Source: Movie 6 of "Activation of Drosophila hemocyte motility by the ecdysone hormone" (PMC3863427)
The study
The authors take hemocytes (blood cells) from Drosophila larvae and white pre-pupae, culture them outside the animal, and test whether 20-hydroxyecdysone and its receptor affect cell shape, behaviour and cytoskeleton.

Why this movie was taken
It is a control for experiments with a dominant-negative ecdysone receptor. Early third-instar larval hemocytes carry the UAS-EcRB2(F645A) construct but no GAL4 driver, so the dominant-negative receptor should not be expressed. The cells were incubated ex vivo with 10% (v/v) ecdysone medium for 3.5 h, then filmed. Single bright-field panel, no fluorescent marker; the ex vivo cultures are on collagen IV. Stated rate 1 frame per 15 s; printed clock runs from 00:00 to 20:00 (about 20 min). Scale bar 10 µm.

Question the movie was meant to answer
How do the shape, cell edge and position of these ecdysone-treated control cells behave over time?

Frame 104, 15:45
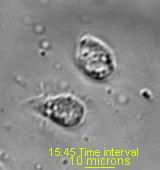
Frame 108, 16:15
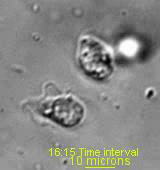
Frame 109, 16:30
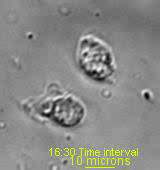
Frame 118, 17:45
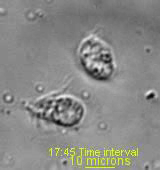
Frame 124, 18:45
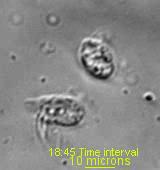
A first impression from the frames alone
Membrane folds may travel rearward along both flanks of the lamella instead of forming at random sites. Seen: on the neighbour-facing flank an arch near the pole (16:00-16:15) gives way to a loop (16:30), then a process rooted and tipped further back (17:15-17:45), then faint folds and a small veil near the rear shoulder (18:15-18:45). I estimate about 7-11 µm of rearward displacement in about 2.5 min. On the underside, short folds near the pole (18:00) become a paired ridge (18:45) whose base lies several µm closer to the rear by 19:30. The notes treat these as separate ruffles. Established: in other cells, lateral actin waves and centripetal flow can carry ruffles along an edge. Inference: one moving zone of actin assembly, or transport of folds, runs front to back on both sides. The fold is not proved to be the same structure between samples, so independent folds remain the main alternative.

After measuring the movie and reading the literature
Fly blood cell ruffle slides rearward along flank
In one hormone-treated fly blood cell, a membrane fold that appears near the protruding tip moves about 11 µm back along one side of the nearly stationary cell in about 3 minutes; the other side and the neighbouring cell do not clearly show the same thing, and the cause is untested.

First, the limits. Rearward travel is firm on one of two flanks of one of two cells in this movie. The mechanism is untested, and so is any dependence on ecdysone. The one other movie that could be measured does not show a general rearward rule.

The question is whether a hemocyte that ruffles without crawling folds its edge at random places or carries folds away from its protrusive end. The movie has 81 distinct images, 15 s apart. On the flank facing the neighbour, successive distinct frames show a fold further back: thin folds near the pole at 15:15-15:45, an arch at 16:00-16:30, a slanted process to 17:45, then a fading fold at the rear shoulder by 18:45. A kymograph just outside the edge gives a diagonal. The best line is 3.9 µm/min rearward over about 11 µm; static and forward lines score about a third as well (p=0.0005). The rear edge stays within 3 pixels and the centroid shifts slightly the other way, so the fold moves over the substrate. A tethered particle shows no matching drift.

Of three other candidates on this flank, 10:00-11:45 is supported only in a chosen window, 12:15-14:00 is borderline with conflicting direction, and 14:15-15:15 fails. Over 9:00-20:00, frame pairs favour rearward motion (p=0.004), although within the main track alone p=0.055. On the underside, a ridge root moves about 3 µm in a minute and then jumps back; no scan there is significant. A single zone sweeping both flanks is not supported.

In the pre-pupal movie, 13 of 68 ruffle ribs turn by more than 20° (19% against 8% expected), but the median rib does not beat chance. Four other opened movies were not measured.

What carries the fold is inference. Its speed lies within published Drosophila hemocyte actin flow, 3.2 ± 1.8 µm/min, which mildly favours carriage by flowing cortex; an assembly wave remains possible. The nearest known case is Dictyostelium, whose protrusions pass rearward along alternating sides, but stay fixed to the surface when adherent and move ~35 µm/min when not.

The source paper describes ruffles at varied angles and tracks whole cells; I found no fold travel in the text passages, Figs 1-4 or supplement text (Figs S1-S3 not viewed). The group's earlier paper measured flow on radial lines. What is left as new is one well-measured track in one cell.

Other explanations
1. Independent folds at random sites: about 8% for the upper flank (against it, p=0.0005 and frame-by-frame continuity; for it, the shape change and main-track asymmetry only p=0.055). Not excluded for the lower flank (about 55%).
2. Travelling actin-assembly wave along the edge: about 35%. For: arch and rod look like reassembly; some ribs sweep sideways in Movie 3. Against: only the speed match to flow. Bright field at 15 s cannot separate them.
3. Medium flow bending a flexible process: about 5%. Against: the root moves too, the tethered particle shows no trend, and the pole process points left while the lower ridge moves right.
4. Body or stage drift: <2%.
5. Pull-away of an attachment to the upper neighbour: about 5%. The process points at the neighbour from 17:00, but travel starts before that, as a free arch.

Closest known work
NEAREST: PMC3305346 (opened at passages). Dictyostelium protrusions propagate from front to back along roughly alternating sides. Same: front-to-back travel along a flank. Differs: on adherent cells side bumps are stationary to the surface, and free waves move ~35 µm/min; here the fold moves over the substrate at ~4 µm/min on a nearly stationary cell. Left as new: one such track in one larval Drosophila hemocyte.
PMC4398973 (opened at passages): embryonic Drosophila hemocytes, actin flow 3.2 ± 1.8 µm/min, myosin particles 3.4 µm/min. Similar speed; no flank ruffle tracking seen in the passages.
PMC3252279 (opened at passages): same group, pre-pupal haemocytes; ruffles, a membrane that continually changes orientation, and radial retrograde-flow kymographs. Sideways travel not measured in what I read.
Abstracts only, not opened: PMC6705860 and PMC3080874, PMC7380942.

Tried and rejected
Against or not supporting the reading: lower-flank line scans all non-significant; lower asymmetry 9:00-17:30 p=0.56; 14:15-15:15 p=0.43; 12:15-14:00 p=0.05 with conflicting direction between bands; 9:30-11:45 p=0.13 against p=0.0035 for 10:00-11:45, so that episode depends on the window; several sliding windows (e.g. starting 9:00, 11:30, 13:00, 13:30, 14:00-15:00) non-significant, two of them with a slightly forward best line; main-track asymmetry p=0.055; Movie 3 median displacement not above null.
Windows were partly chosen by eye and about 30 were scanned, so p values are optimistic: the main track (p=0.0005) survives that correction, the 10:00-11:45 episode does not.
Superseded: automatic body segmentation failed, so fixed bands were used. The first line scan was partly driven by one-frame debris, gave 12:15-14:00 as forward (p=0.92), and gave a forward lower-band hit, v=-5 px/min, x 65->41, p=0.002, which I attribute to the body edge at x~65; it was repeated with per-frame normalisation and narrower x. Upper cell: no clear matching rearward track by eye, not tested. A planned planted-spot positive control was not carried out.

